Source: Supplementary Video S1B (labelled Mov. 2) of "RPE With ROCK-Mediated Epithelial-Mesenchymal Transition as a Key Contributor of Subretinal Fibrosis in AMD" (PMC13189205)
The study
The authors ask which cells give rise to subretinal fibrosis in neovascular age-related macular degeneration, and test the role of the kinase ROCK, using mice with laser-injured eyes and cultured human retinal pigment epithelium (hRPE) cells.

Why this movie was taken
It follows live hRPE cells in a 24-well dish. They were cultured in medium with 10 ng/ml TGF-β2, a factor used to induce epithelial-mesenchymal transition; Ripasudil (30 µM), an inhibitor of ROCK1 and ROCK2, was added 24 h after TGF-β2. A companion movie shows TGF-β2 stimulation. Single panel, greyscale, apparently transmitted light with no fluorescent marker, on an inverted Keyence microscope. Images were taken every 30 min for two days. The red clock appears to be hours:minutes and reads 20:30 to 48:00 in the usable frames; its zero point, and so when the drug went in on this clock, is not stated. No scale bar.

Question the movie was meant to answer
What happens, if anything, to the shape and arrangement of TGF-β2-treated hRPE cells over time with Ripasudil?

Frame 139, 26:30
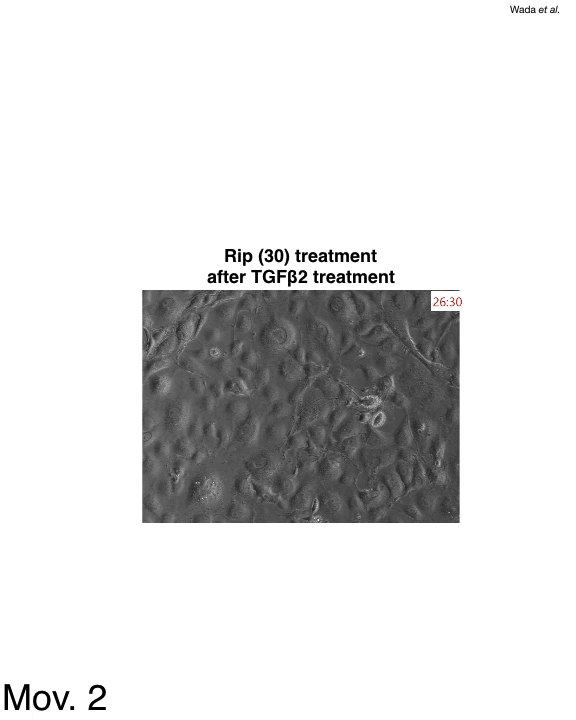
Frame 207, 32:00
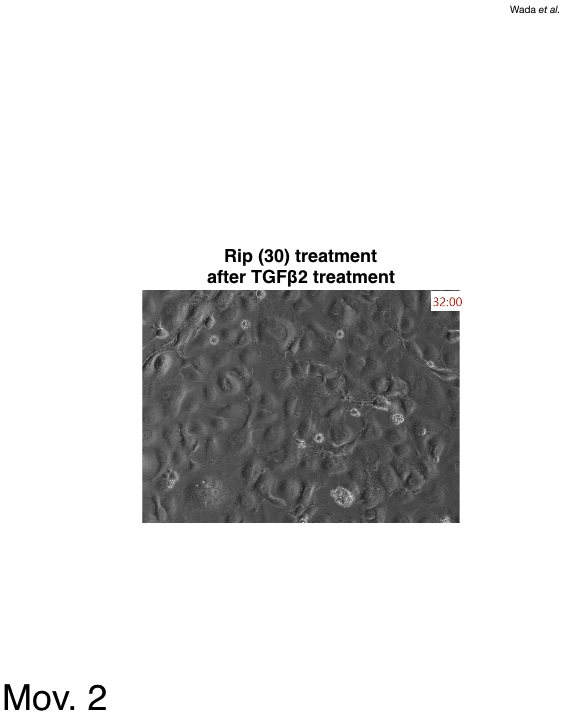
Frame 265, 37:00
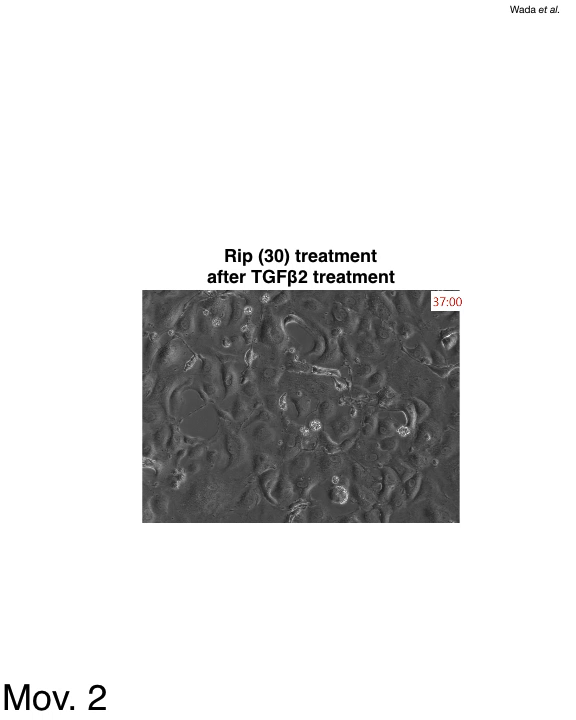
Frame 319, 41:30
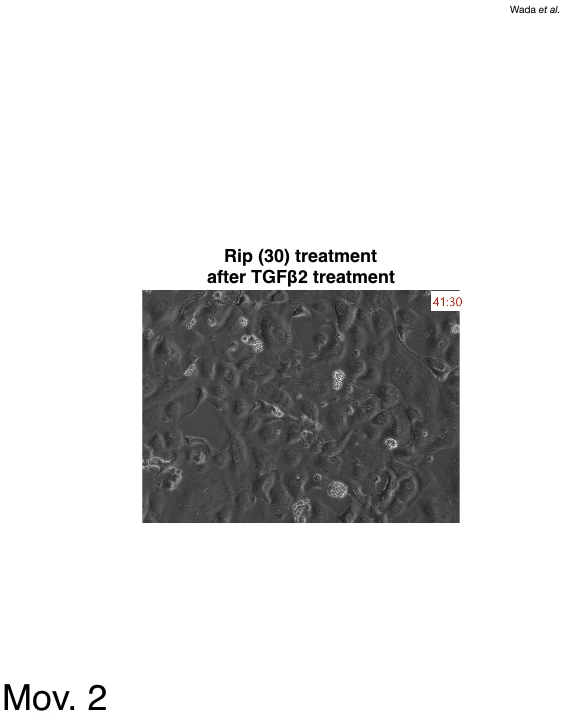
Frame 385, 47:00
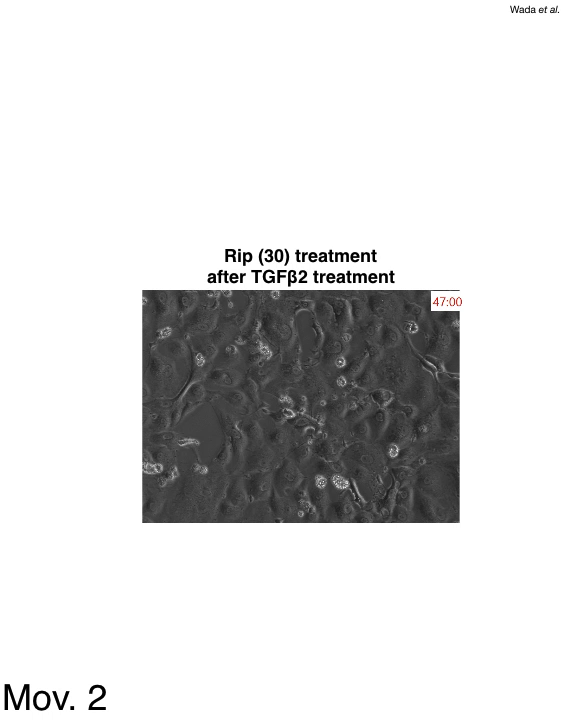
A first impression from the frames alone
The top gap opens about where one of the broadest, flattest cells had been. Seen: a large, well-spread cell with concentric contours is present near the top from 21:30 through about 32:00. Arcs appear there by 33:00-34:00, and a smooth opening flanked by crescents is there by 35:30. Established: in endothelial cells, RhoA-inactivating toxins thin cells until tunnels open through them, a process described as dewetting. Inference: a gap could start inside or at the edge of an over-thinned RPE cell and not at a junction, leaving that cell as a crescent. Exact coincidence of cell and gap is not certain at 30-min spacing.

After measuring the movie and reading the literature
Cell-sheet gap opens beside, not inside, broad cell
In one movie of retinal pigment cells given TGF-β2 and then a ROCK inhibitor, the gap near the top of the sheet opens as two small round clearings between neighbouring cells, while the broad cell suspected of tearing stays whole beside it to the end.

The question was whether the gap near the top of the RPE sheet tears open through one of its broadest cells, as tunnels open through toxin-treated endothelial cells. What is missing comes first: there is no membrane label, no imaging faster than 30 minutes and no later untreated control, so neither the exact rim nor the drug's role can be settled.

The gap is real, one event in one movie. Smooth area rises from at most 25 px before 35:30 to 70 px at 35:30 and 332 px at 39:00, centred near (301,337). It matches the left bare area in grey level and lasts to 48:00.

The proposed cell is not its source. The ring-nucleus cell lies 20-30 px to the left. Forward and backward tracking disagree by up to about 13 px but both keep it there from 21:00 to 48:00, and no smooth pixel patch appears in its central body in any of 55 steps. Its outer lamella cannot be resolved. At 35:00, by eye, two round clearings appear between a narrow bright cell and a domed cell, with a thin arc between them; by 36:00 they have merged. The area measure misses this first stage. The crescent on the right later shows the domed cell's own nucleus. This meets the first reader's refutation: the cell stays intact and several cells surround the site.

Separation at a cell border is the simplest reading, about 60%. What drives it is less clear. Beside the left gap a bright cell rounds up and becomes stellate, and at two further sites bare area surrounds or adjoins a round bright cell. But a proximity test gave no support at the top: 69% of random points lie as close to a bright body at 35:00, and only one of five clearings beat chance. Paired pores in a thin lamella of the domed cell remain possible, about one in six.

The companion movie is the TGF-β2-only stage, and its displaced 20:00 frame already contains a smooth gap-like patch, so the drug may not be required.

The passages read in the paper describe only a return toward epithelial shape. Fig. 5B is too coarse for holes, though bright round bodies look more numerous at 30 µM; Fig. 6 used 3 µM; the supplement plots scratch closure and proliferation. Ripasudil is already known to retract and round trabecular meshwork cells and loosen Schlemm's canal endothelial junctions. Toxin-driven dewetting is a looser analogy. What is left as new is small: paired clearings in one RPE movie, mechanism untested.

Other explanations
1) Tunnel through broad cell A: about 3-5%. Central body intact in 55 of 55 steps; its thin outer lamella under D cannot be resolved.
2) Paired pores in a thin lamella of C (or an outer sheet of A) that merge when the strand breaks: about 20%. For: two smooth discs with a bridge and a cusp on C, and a similar pair on the left. Against: the discs lie where D meets C, and distinct cells border them.
3) Cell rounding, loss or toxicity as the main cause: about 15%. For: 2 sites (bottom, right) are bare areas around or beside round bright cells, and Fig. 5B shows more bright round bodies at 30 µM. Against for the top: no rounded cell within chance distance at 35:00, none seen leaving that spot.
4) Focus, compression, drift or fluid dome: under 3%. Lasts to 48:00, becomes angular, same grey level as the left gap.
5) Nearness to a broad cell is coincidence, since spread cells tile the field: plausible, not tested.

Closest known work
PMC4725980 (passages read), the nearest: ripasudil makes monkey trabecular meshwork cells retract and round, and lowers resistance and ZO-1 area in Schlemm's canal endothelial monolayers. Same: drug, retraction, looser junctions. Differs: cell types, 30-60 min, cell shape reversible, no TGF-β2, no time-lapse of holes. Left as new: only that paired round clearings that merge are seen in one movie of RPE.
PMC5490010 (passages) and PMC10959525 (passages): RhoA-inactivating toxins open transcellular tunnels in endothelial cells. Same: round openings, low Rho signalling. Differs: toxin, endothelium, openings within one cell.
PMC13469578 (passages): model of spontaneous holes in epithelial sheets, citing MDCK on soft gels. Differs: no ROCK drug, driven by collective flow.
PMC12178431 (passages; ripasudil and RPE EMT) and PMC7683314 (passages; Y-27632 and RPE): no hole formation in the passages returned.

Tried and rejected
Texture threshold 1.2 undercounts the gap and fluctuates (22-91 px); replaced by 2.0-3.0, which still misses the f243 discs. Bright-body proximity test: no support at the top, 1 of 5 clearings beyond chance, so the retraction claim was lowered from 70%. Companion movie has low contrast and is texture-poor throughout (4.7-11% of pixels below 2.5), so no drug-versus-no-drug number is claimed. Searches for holes in RPE or epithelium under ROCK inhibitors found no direct precedent; title and abstract search only.

